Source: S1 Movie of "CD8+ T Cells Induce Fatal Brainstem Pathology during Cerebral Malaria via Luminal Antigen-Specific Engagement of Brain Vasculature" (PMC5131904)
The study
The authors use intravital two-photon microscopy in living, anaesthetised mice infected with the malaria parasite Plasmodium berghei ANKA, a model of cerebral malaria, to examine how innate and adaptive immune cells relate to brain blood vessels during the disease.

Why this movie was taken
It is part of the basic description of innate immune cells. LysM-gfp/+ reporter mice carry GFP in myelomonocytic cells (monocytes and neutrophils; green). Blood vessels are red, filled with an injected tracer (Evans blue according to the movie caption; the matching figure legend says quantum dots). Title cards introduce the segments; the first reads "Uninfected Mice". The caption lists uninfected (d0), day 5 (infected, without symptoms) and day 6 (with symptoms), with separate mice at each time point. Panels: CNS, through a thinned skull window, left; ear skin, a peripheral comparison, right. Views are 3D reconstructions over time. The clock is in hrs:min and reads 00:20 in the last frame; it probably restarts in each segment. Scale bar 30 µm.

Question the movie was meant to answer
How are myelomonocytic cells distributed relative to blood vessels in brain and ear, how do they move, and does this differ between uninfected, day 5 and day 6 mice?

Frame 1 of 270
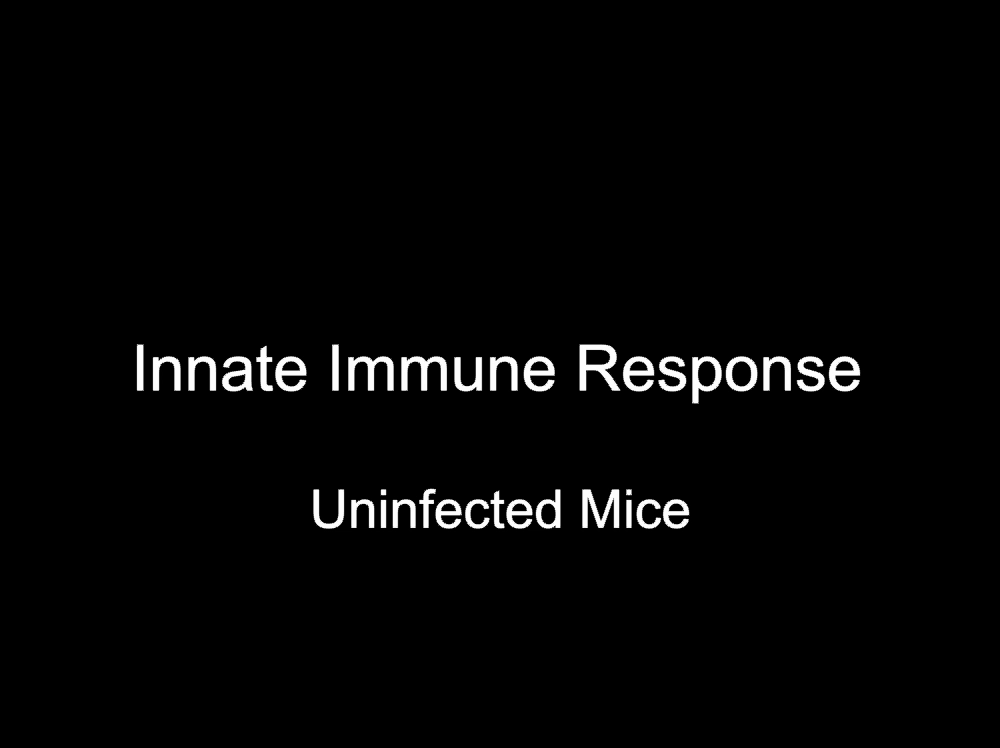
The system is the meeting point between circulating innate immune cells and the vessel wall, in brain and, for comparison, ear skin. Neutrophils and monocytes carry GFP from the LysM locus, and an injected tracer fills the plasma, so each cell can be placed relative to the vessel lumen. GFP alone does not separate the two cell types, and some tissue macrophages can also express it.

In healthy tissue, other work shows that most of these cells pass through with the blood, often too fast for two-photon volumes to catch. Brain endothelium, sealed by tight junctions and low in adhesion molecules, holds few of them; skin normally keeps some resident myeloid cells. Inflamed endothelium displays selectins, ICAM-1 and VCAM-1, so leukocytes roll, arrest, crawl and sometimes cross the wall. In P. berghei ANKA infection, parasitised red cells and cytokines probably push endothelium toward this state, and the comparison of days 5 and 6 asks whether myeloid behaviour changes as symptoms appear, and whether any change is particular to the brain.

No tissue is visible yet: the title card announces uninfected mice, so the first segment should give the resting baseline. Its cell numbers, positions and movement remain to be seen.

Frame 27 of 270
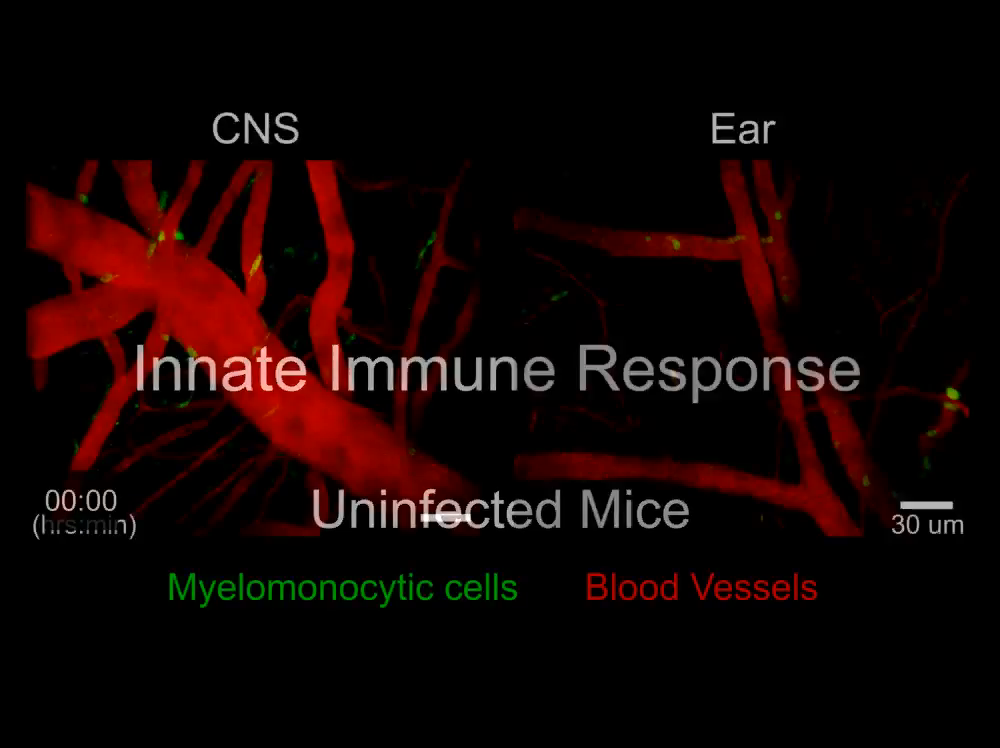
The resting brain surface already holds a sparse set of myelomonocytic cells, and most of them sit on or against vessels. In the CNS panel, small GFP-positive cells lie along the edges of a wide vessel, roughly 50 µm across, and cluster where branches join it. Several are drawn out along the vessel axis, and a few fainter ones lie between vessels. The wide trunk and its converging branches suggest a pial or meningeal venule, the vessel type where leukocytes usually adhere. The cells could be monocytes patrolling the endothelium, marginated neutrophils, or perivascular and meningeal macrophages outside the wall. Overlap with the tracer in a projected volume cannot settle which.

The ear is similarly sparse, with scattered cells along its vessels and a brighter group beside a small one, so neither tissue looks inflamed. The clock reads 00:00 and the image is still fading in, so faint cells may be missed and movement cannot yet be judged.

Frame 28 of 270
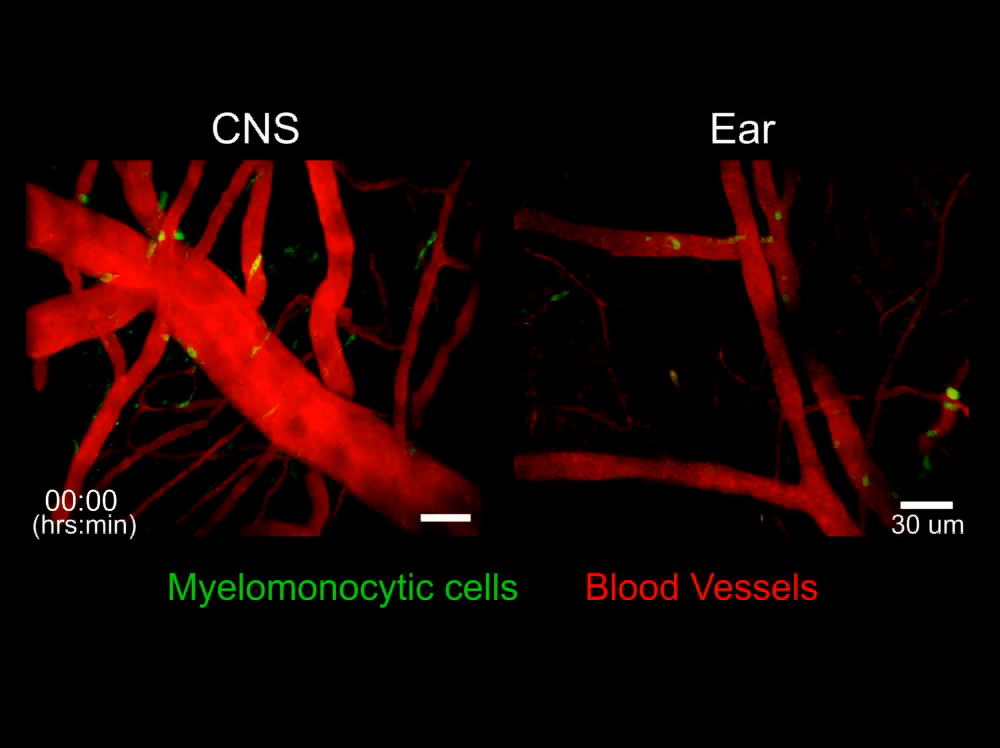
The system has not changed: the clock still reads 00:00 and every GFP-positive cell holds its place, so the extra detail comes only from the finished fade-in. The full-brightness view supports a quiet baseline. Tracer stays inside sharply bounded vessels in both tissues, with no obvious haze around them, as expected where endothelium retains plasma, although slow leakage could not be seen in one time point.

In the brain, bright compact or elongated cells remain associated with the large vessel and its branches, while dimmer, irregular ones lie between vessels. The dim cells are probably resident meningeal or perivascular macrophages, which can express LysM weakly, though deeper cells would also look faint. One curved cell continues the course of a thin capillary-like loop where tracer is weak, so it may be a blood cell squeezed inside the capillary. In the ear, an elongated cell lies along a faint capillary and a small spindle lies between vessels; either could be a resident skin cell or, for the elongated one, a cell in transit. Their movement will help separate residents from patrolling or adherent blood cells.

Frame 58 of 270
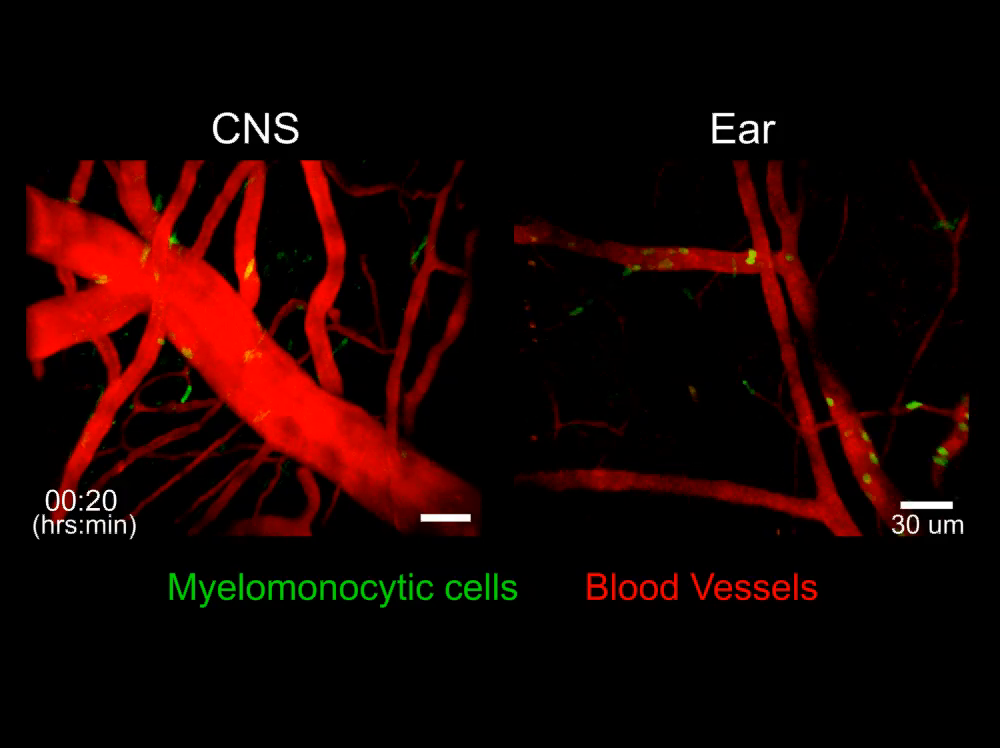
Over twenty minutes the uninfected brain keeps most of its myelomonocytic cells in place, yet it is also being patrolled. Cells on the upper branch and along the trunk's edge hold their positions, as perivascular residents or firmly adherent cells would. At the branch junction, one cell instead climbs one side of a small branch, crosses it, descends the other side and moves onto the trunk, covering about 55 µm at roughly 3 µm/min. Flow would have swept a free cell away, so it is probably crawling on the vessel wall, as patrolling monocytes do elsewhere, with or against flow [PMC5742122]. Elongated cells occupy one stretch of the capillary loop at 00:00, 00:14 and 00:20 but not between, so they are probably blood cells squeezing through.

In the ear, venular cells change at nearly every two-minute time point and are most numerous at 00:16 and 00:20. In LysM-GFP mice, neutrophils roll in uninflamed dermal venules but hardly at all in pial ones [PMC4102563], which fits this contrast. Elongated cells also advance along ear capillaries, at about 6–10 µm/min where they move freely. The adjacent straight vessel, probably an arteriole, narrows from about 12 to 8 µm. Tracer remains confined in both tissues.

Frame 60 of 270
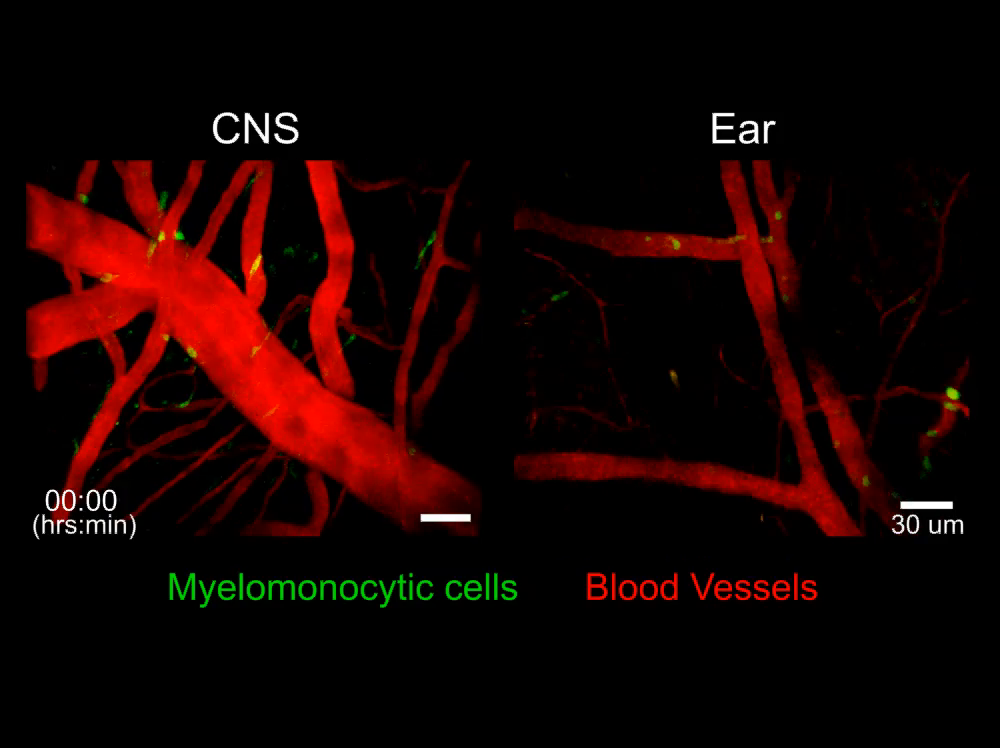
No new biological time has passed: the clock returns to 00:00 and the same vessels reappear, so the uninfected segment is replaying. The drop in ear cells is the return to the starting state, not detachment or a response to infection.

Seeing end and start together sharpens the baseline. In the brain, most cells occupy matching places along the trunk and branches, supporting stable residence or firm adhesion. The exceptions are the crawling cell, back at the foot of the small branch instead of on the trunk, and the capillary loop, where the elongated cell lies in a different stretch and shape, as a different passing cell would. In the ear, the dim spindle between vessels shifts only as much as the tissue drifts, so it is probably a resident. The elongated cells on a faint capillary look alike at both times, but others came and went along it in between. The horizontal vessel, probably a venule, goes from a few cells to many.

The straight ear vessel and the one joining it below are both wider at the start than at the end, while that venule stays near 13 µm. This strengthens the case for arteriolar constriction, which could slow venular flow and favour leukocyte contact, though neither flow nor that link is measured here.

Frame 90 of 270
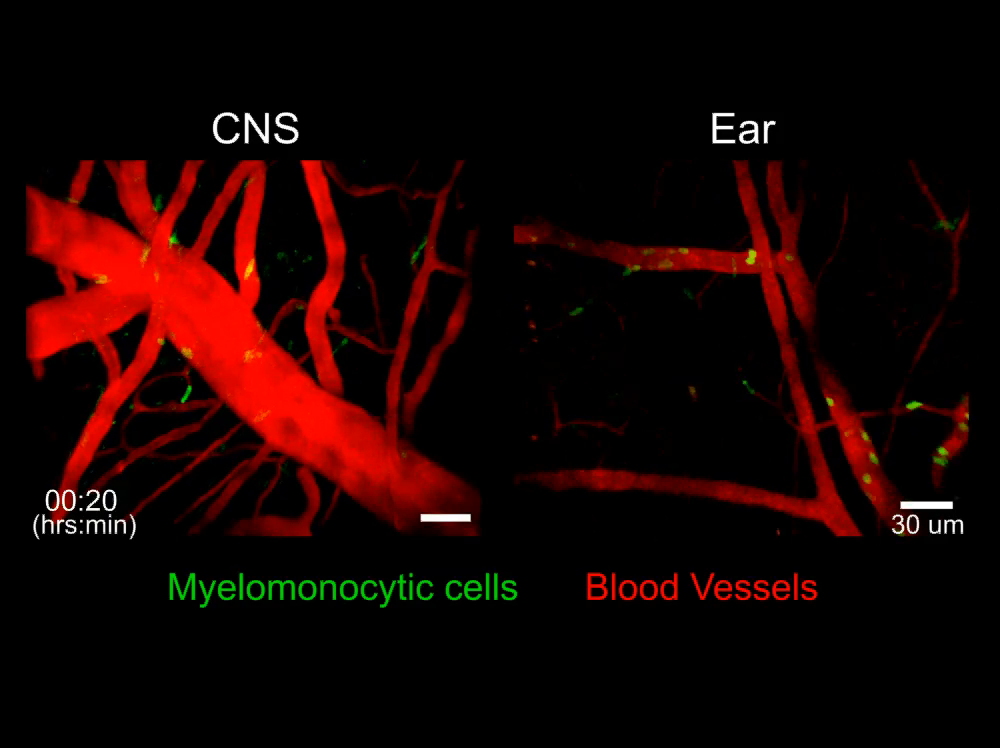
The replay confirms the contrast at rest: most brain cells stay at their sites, with a single crawler circling the junction branch, while ear cells both pass through capillaries and come and go in venules. In the ear, elongated cells travel up a fine capillary to its crossing with the straight vessel, covering about 20–35 µm between two-minute time points if each is one cell. By 00:10 one has taken the left branch and another lies on the opposite side. The left-hand cell then advances about 15, 6 and 4 µm at successive time points and nearly stops. Other elongated cells move along a second capillary, one of them starting beside the venule. Blood flow would probably have cleared such cells within seconds, so adhesive crawling or tight squeezing is more likely.

The horizontal venule holds three or four cells until 00:06, only one or two from 00:08 to 00:14, and most at 00:16 and 00:20 with a dip between, so occupancy fluctuates rather than building steadily. The presumed arterioles narrow mainly from 00:14. That may favour the late increase, though the early cells came without it, and tissue drift at 00:16 may contribute.

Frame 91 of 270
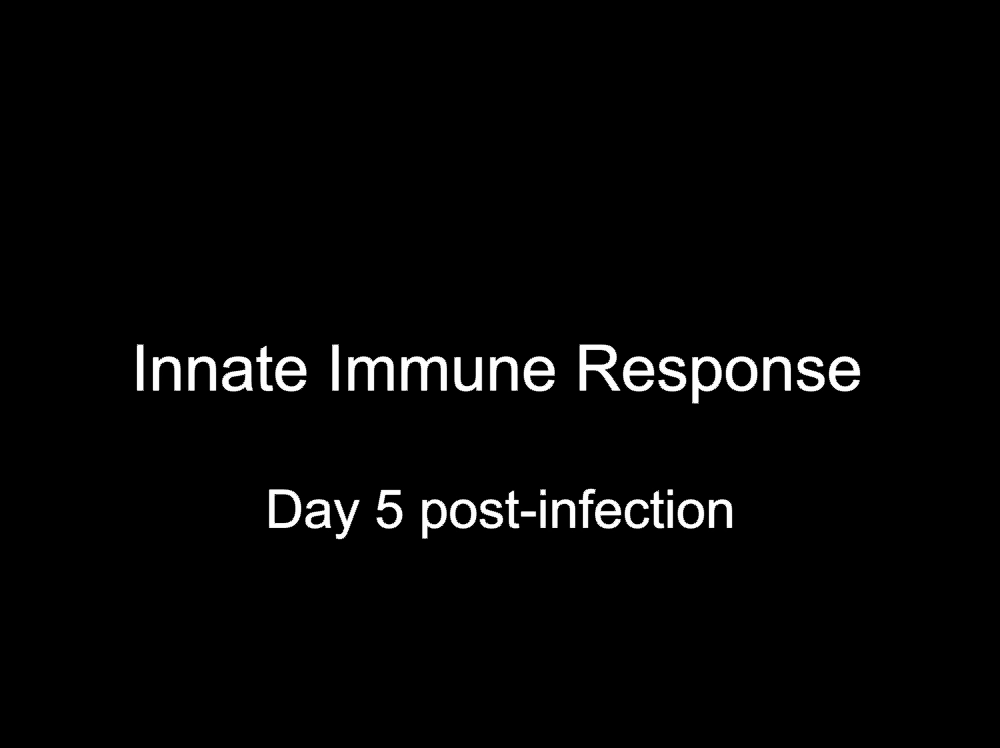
The experiment now moves to infected mice that still lack symptoms, and no cells or vessels are visible behind the day 5 title card. A different animal follows, so the vanished baseline cells have not responded to anything, and differences in vessel layout or cell number may partly reflect another mouse and field.

By this stage in P. berghei ANKA infection, other work describes rising parasitaemia, inflammatory cytokines and mobilised monocytes, with primed CD8 T cells beginning to reach the brain. With a different GFP reporter, monocytes already rolled along and adhered to brain venules on days 5–6, while stationary neutrophils were not seen even when signs appeared [PMC4102563]. If brain endothelium is already activated here, myelomonocytic cells should accumulate and crawl along pial venules before symptoms. A similar rise in the ear would suggest a systemic effect instead.

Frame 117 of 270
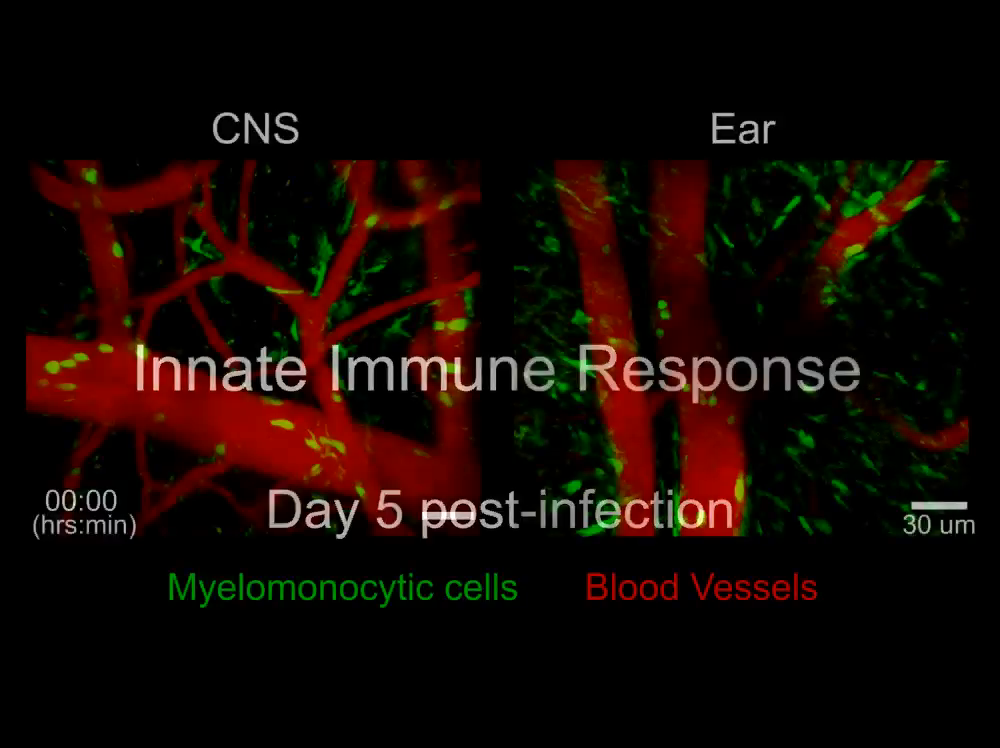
Before symptoms, this infected brain already holds more myelomonocytic cells than the uninfected field, both on vessels and between them. Compact, oval GFP-positive cells lie over the broad trunk, probably a pial venule, and on neighbouring vessels. Near its lower branch point, several are irregular or carry fine processes, a shape that suggests adherent, spreading cells or perivascular macrophages rather than cells carried in flow. One thin cell stretches along a smaller vessel, as a patrolling monocyte or flattened perivascular cell might. Branched cells between vessels look like meningeal macrophages, or perhaps recruited monocytes.

The ear is also much richer, with many small, elongated cells spread through the dermis and others along a vessel. This fits a systemic myeloid response better than a brain-only one, but another mouse, site or depth could also explain it. Some fine parallel streaks may be collagen signal. Tracer stays largely within vessels, with no obvious leak. At 00:00, movement cannot yet be judged.

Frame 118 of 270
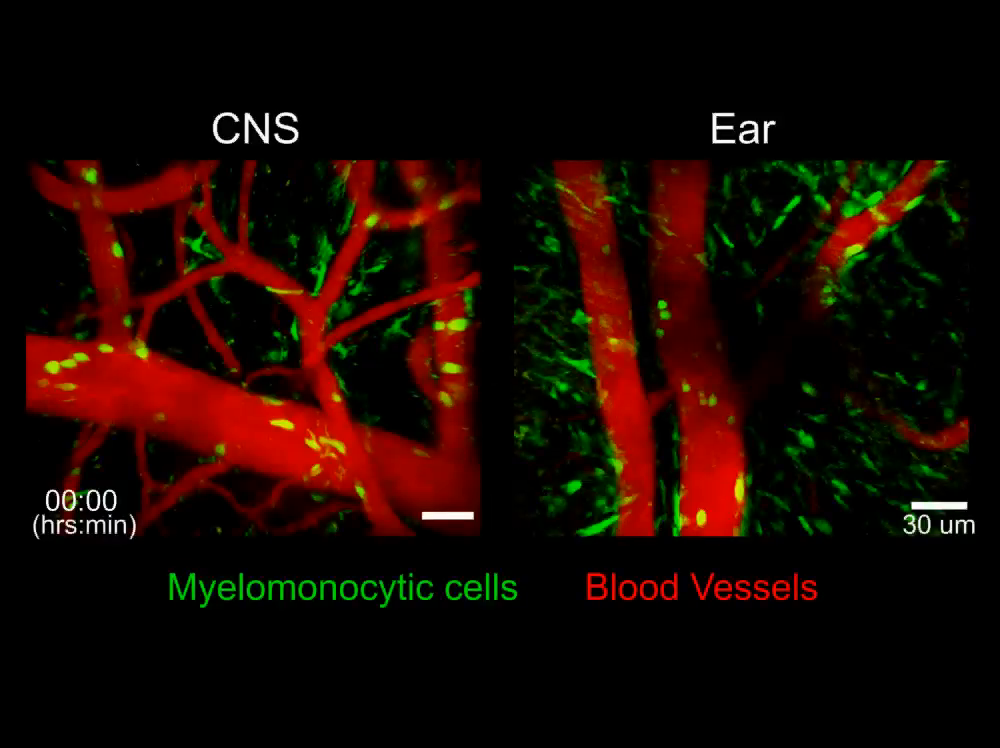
The system has not changed: the clock still reads 00:00, and each myelomonocytic cell keeps its place and shape as the title clears, so the added detail is not recruitment.

The clear view separates two brain populations better. Compact cells, about 10–15 µm long, overlie the presumed venular trunk and the side vessel joining it, as leukocytes adhering to activated endothelium would, although a projection cannot prove they are inside. Between vessels, cells with short arms resemble meningeal macrophages, and the branched group on the trunk may be the same type lying on its outer wall. Only the compact cells are therefore good candidates for recruitment from blood.

Tracer remains sharply bounded in the brain, with no obvious leak. In the ear, the dim stretch of the central vessel is more likely depth or shadowing than lost perfusion. Movement must now show which cells are adherent, crawling or resident.

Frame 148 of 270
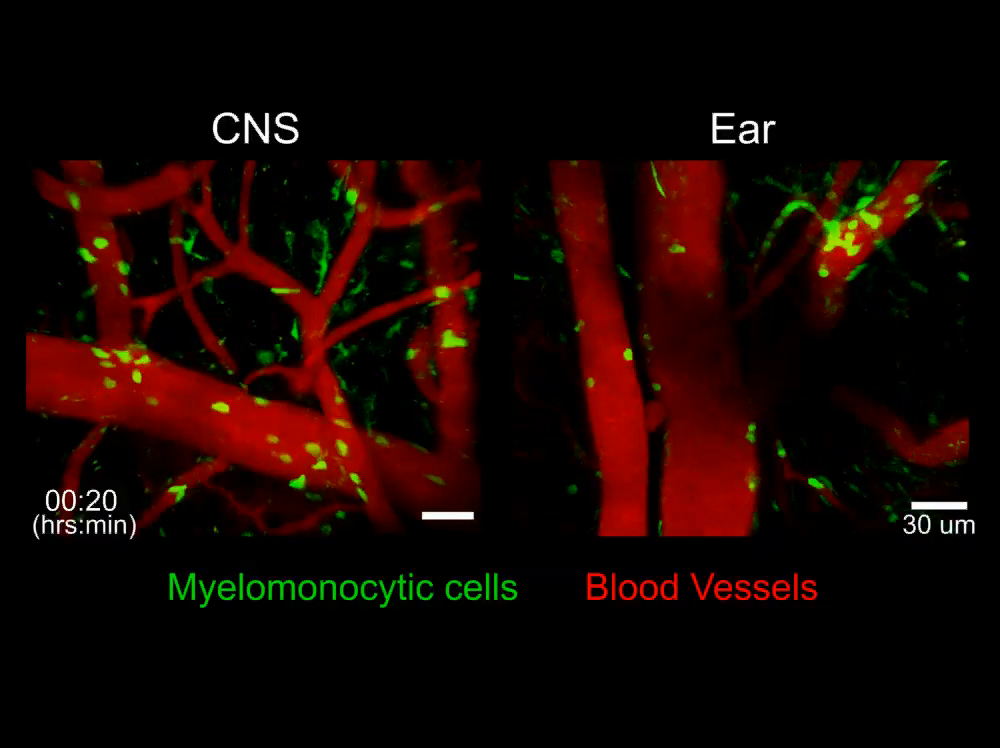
Before symptoms, myelomonocytic cells crawl along the brain's presumed venules, regrouping without a clear rise in number. Compact cells on the trunk can be followed between two-minute time points: from 00:08, two move away from the side-vessel junction and advance about 50 µm along the wall in twelve minutes, while others arrive from one end of the trunk at a similar 4–5 µm/min and build the cluster at that junction by 00:20. Free cells would be gone in seconds, so activated endothelium is probably holding them as they crawl. Fine branched processes on the trunk and branched cells between vessels stay put, as macrophages on the outer wall and in the meninges would, while compact cells come and go across them.

The thin cell takes another course. It leaves the smaller vessel, passes over two more and crosses the tracer-free gaps between them at about 8 µm/min; from 00:12 a second thin cell arrives along the same curve. They probably share a poorly filled capillary or a meningeal tissue track, so they do not show exit from a vessel.

In the ear, dermal cells and collagen-like streaks fade together while a finer vessel appears, so focus drift probably explains their loss and weakens my dermal comparison. One vessel gathers a dense cluster of rounded cells from 00:16, so intravascular adhesion is not restricted to brain.

